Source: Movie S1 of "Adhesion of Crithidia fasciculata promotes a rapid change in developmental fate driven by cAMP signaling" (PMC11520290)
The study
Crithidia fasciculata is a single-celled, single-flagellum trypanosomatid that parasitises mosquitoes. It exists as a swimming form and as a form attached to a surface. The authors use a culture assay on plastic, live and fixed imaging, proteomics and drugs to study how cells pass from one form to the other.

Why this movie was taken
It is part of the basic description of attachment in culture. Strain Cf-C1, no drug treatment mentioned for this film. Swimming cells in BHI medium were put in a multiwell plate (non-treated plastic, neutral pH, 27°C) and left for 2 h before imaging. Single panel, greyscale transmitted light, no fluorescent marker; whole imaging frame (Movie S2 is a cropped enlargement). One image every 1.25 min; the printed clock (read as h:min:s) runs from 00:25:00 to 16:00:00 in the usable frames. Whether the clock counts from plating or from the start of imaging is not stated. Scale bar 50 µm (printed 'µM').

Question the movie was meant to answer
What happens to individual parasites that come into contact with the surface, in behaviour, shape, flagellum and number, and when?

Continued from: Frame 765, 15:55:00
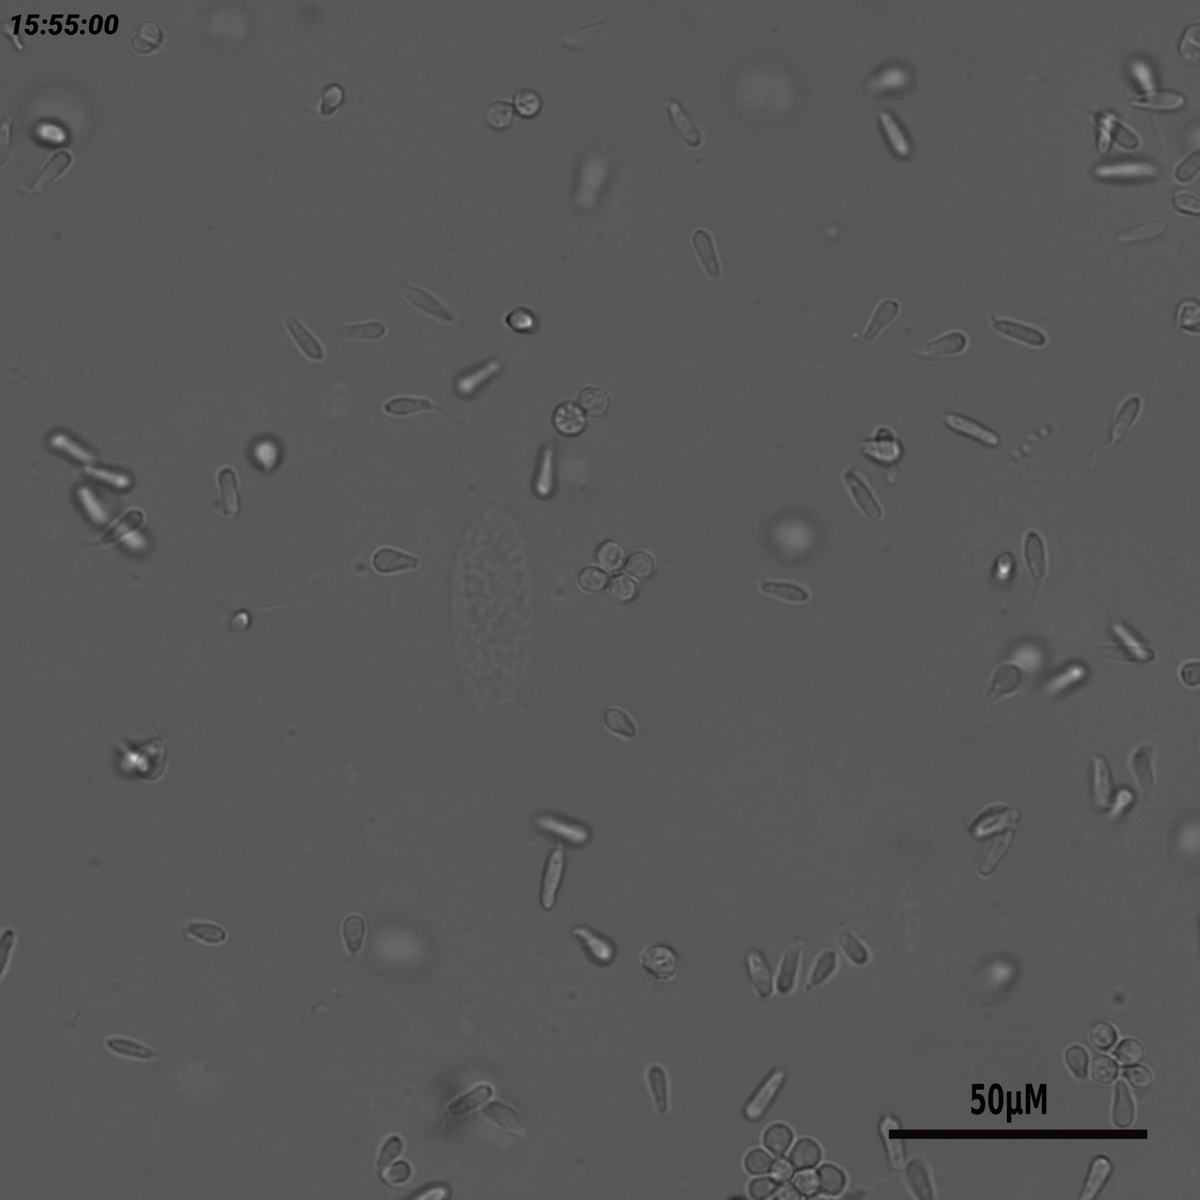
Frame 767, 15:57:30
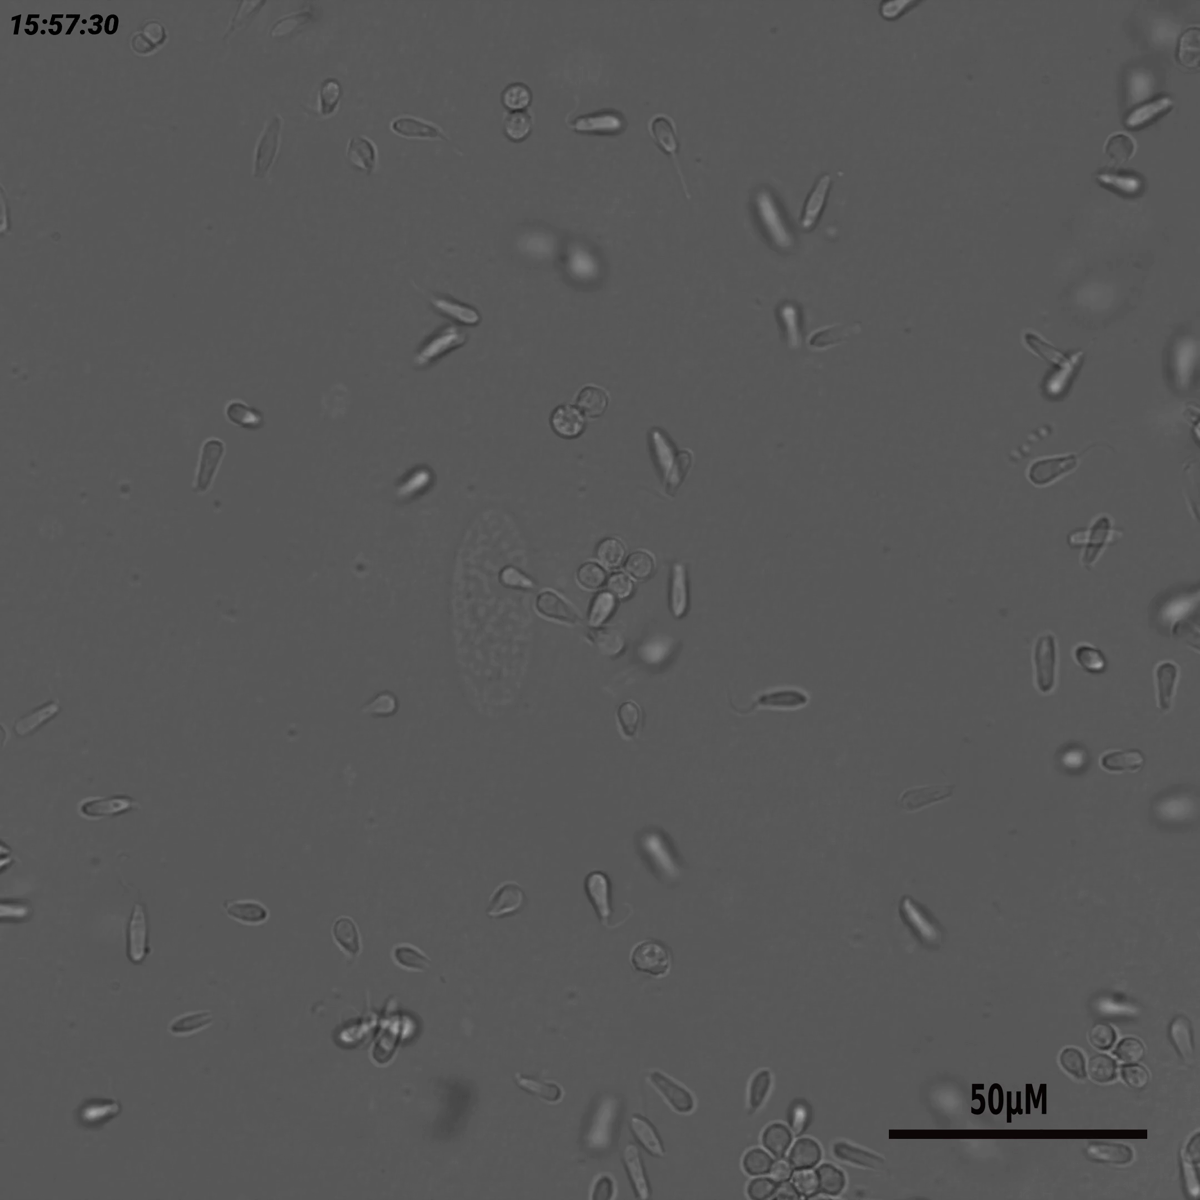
The settler at upper left is completing cytokinesis on the plastic. A faint crease was visible from about 15:42, two lobes showed inside one outline at 15:55, and now two small round lobes, each about 4 µm across, touch at the same spot. Cleavage therefore takes roughly 15 minutes, like the earlier divisions seen here, although growth takes hours; this one comes about 3.5 hours after the cell landed. Whether the daughters have fully separated is not resolved.

The top pair has swung about another 65° with its midpoint still fixed, so its anchorage continues to allow rotation. The three pear-shaped settlers hold their sites. The cell below the central rosette has again tilted around a nearly stationary narrow end, supporting a flagellar anchor.

The rosettes keep their members, and the grainy cell still lacks a clear furrow. The pear-shaped visitor to the lower-right rosette and the row of four slender cells have gone, while new swimmers touch the four-cell central rosette.

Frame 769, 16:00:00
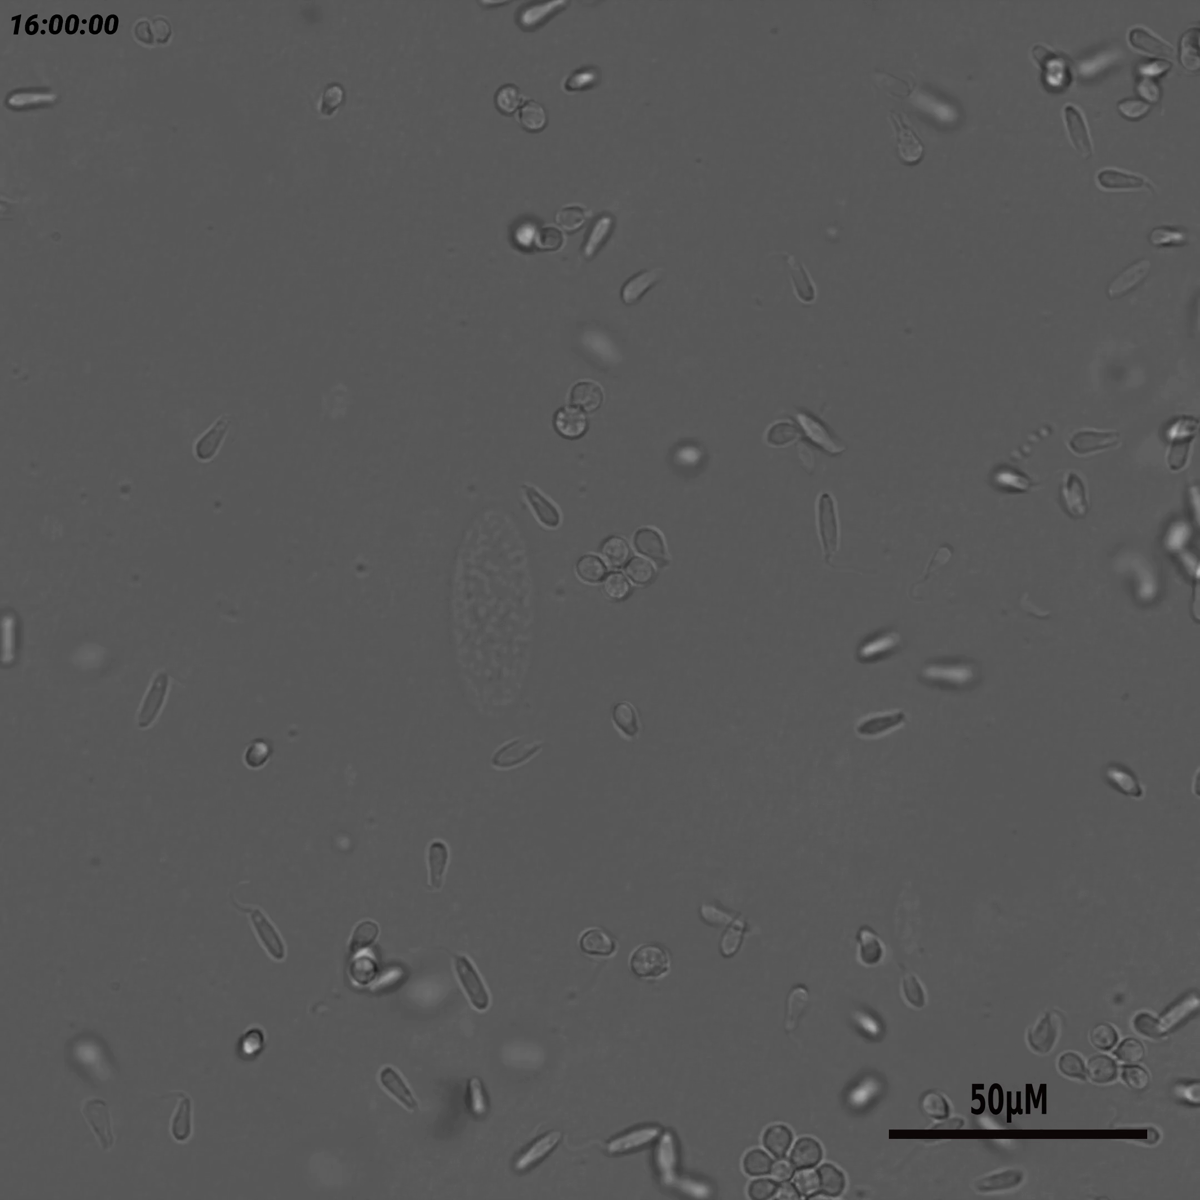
The newly divided family at upper left is holding together on the plastic: its two lobes now lie side by side as distinct cells, their midpoint moving less than about 2 µm. This strengthens the cytokinesis reading, although a remaining connection between the daughters cannot be excluded.

The top pair has swung roughly another 55° in the same direction around a fixed midpoint, and the second central pair has turned slightly. The settlers at top left and beside the lower-right rosette have now held for nearly an hour and about an hour and a half. The lower-left one, in place for about two hours, is partly hidden by visitors but probably still there. The cell below the central rosette also stays, consistent with flagellar anchorage. The top-left settler's long flagellum contrasts with the rounded older residents, in which none can be seen.

The grainy cell still lacks a clear furrow, and the rosettes show no new division. Nearly all swimmers have changed place, some with a long flagellum still trailing, and the central rosette's visitors have been replaced by one pear-shaped neighbour. By the film's end, lasting residence remains the exception, and rosettes grow mainly by retaining daughters.

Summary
*Crithidia* swimmers repeatedly visit the plastic, but few stay. Those that do hold position by a narrow, flagellar end, become short and rounded, and multiply; from other work, a shortened flagellum with a hemidesmosome-like junction anchors them (PMC6687205). The first resident, already there at 00:00, divided at about 02:20–02:40 and reached four cells by 07:30 and about six by 11:55. About eight are visible at the end, with some cut off by the image edge.

Two central founders landed at 05:40 and 06:35 and first divided at about 09:07 and 10:25; the first had four cells by 14:32, the second still two at the end. A lower-right pair landed at 08:37 and became four by 13:40. A top settler, in place by 09:30, divided near 13:17, and an upper-left one that landed at about 12:25 was cleaving by 15:55.

Meanwhile, single cells in or near focus rose from about eight to 60, probably through growth of the swimming population. Attached lineages stayed put and retained their daughters, building rosettes amid this traffic.

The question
The movie answers much of it. Most contacts last minutes: at 05:35:00 only the lower-edge pair remained from 15 minutes earlier. Of ten arrivals followed to lasting residence, five clearly and one probably came as two-lobed, just-dividing bodies (for example 05:40, 08:37, 13:40); in five of these six, one half left and the other stayed. Settlers pivot about their narrow end, broaden, become spherical and divide 3.4–4.9 hours after landing; two founder lineages divided again 4–5 hours later. Cleavage takes about 15–25 minutes.

The flagellum is answered in part. In the two central founders the projecting flagellum went from about 5 µm to invisible within about 1.5–2 hours, before division; in one lower-right cell it went from about 6 to 2 µm over some three hours. Thin filaments near the limit of visibility make these lengths approximate, and the adhesive pad is not resolved. True contact is also hard to separate from passage through focus.

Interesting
1. Many lasting settlers arrive while dividing. Commitment to the surface may be tied to one point in the cell cycle, or dividing cells may simply swim poorly and stay in contact longer. The observation is well supported in this field; the cause is a guess. Tracking swimmers with a cell-cycle marker, and comparing how often dividing and non-dividing cells that touch the plastic stay, could test it.

2. Attached pairs rotate around nearly fixed midpoints; the top pair swung about 170° in one direction in its last 7.5 minutes, while the founder pair swung back and forth. The anchorage may be flexible or swivelling, perhaps driven by residual flagellar beating. The motion is well supported; its cause is unknown. Fast imaging with a labelled flagellum and adhesion proteins could test it.

3. Attached sisters divide out of step, by about half an hour to over an hour in the founder, first central and lower-right families, and the second central pair was still undivided about 5.5 hours after forming. Unequal inheritance at division or local conditions could explain this. The difference is fairly certain, the cause unknown. Tracking many lineages with a cell-cycle marker would help.

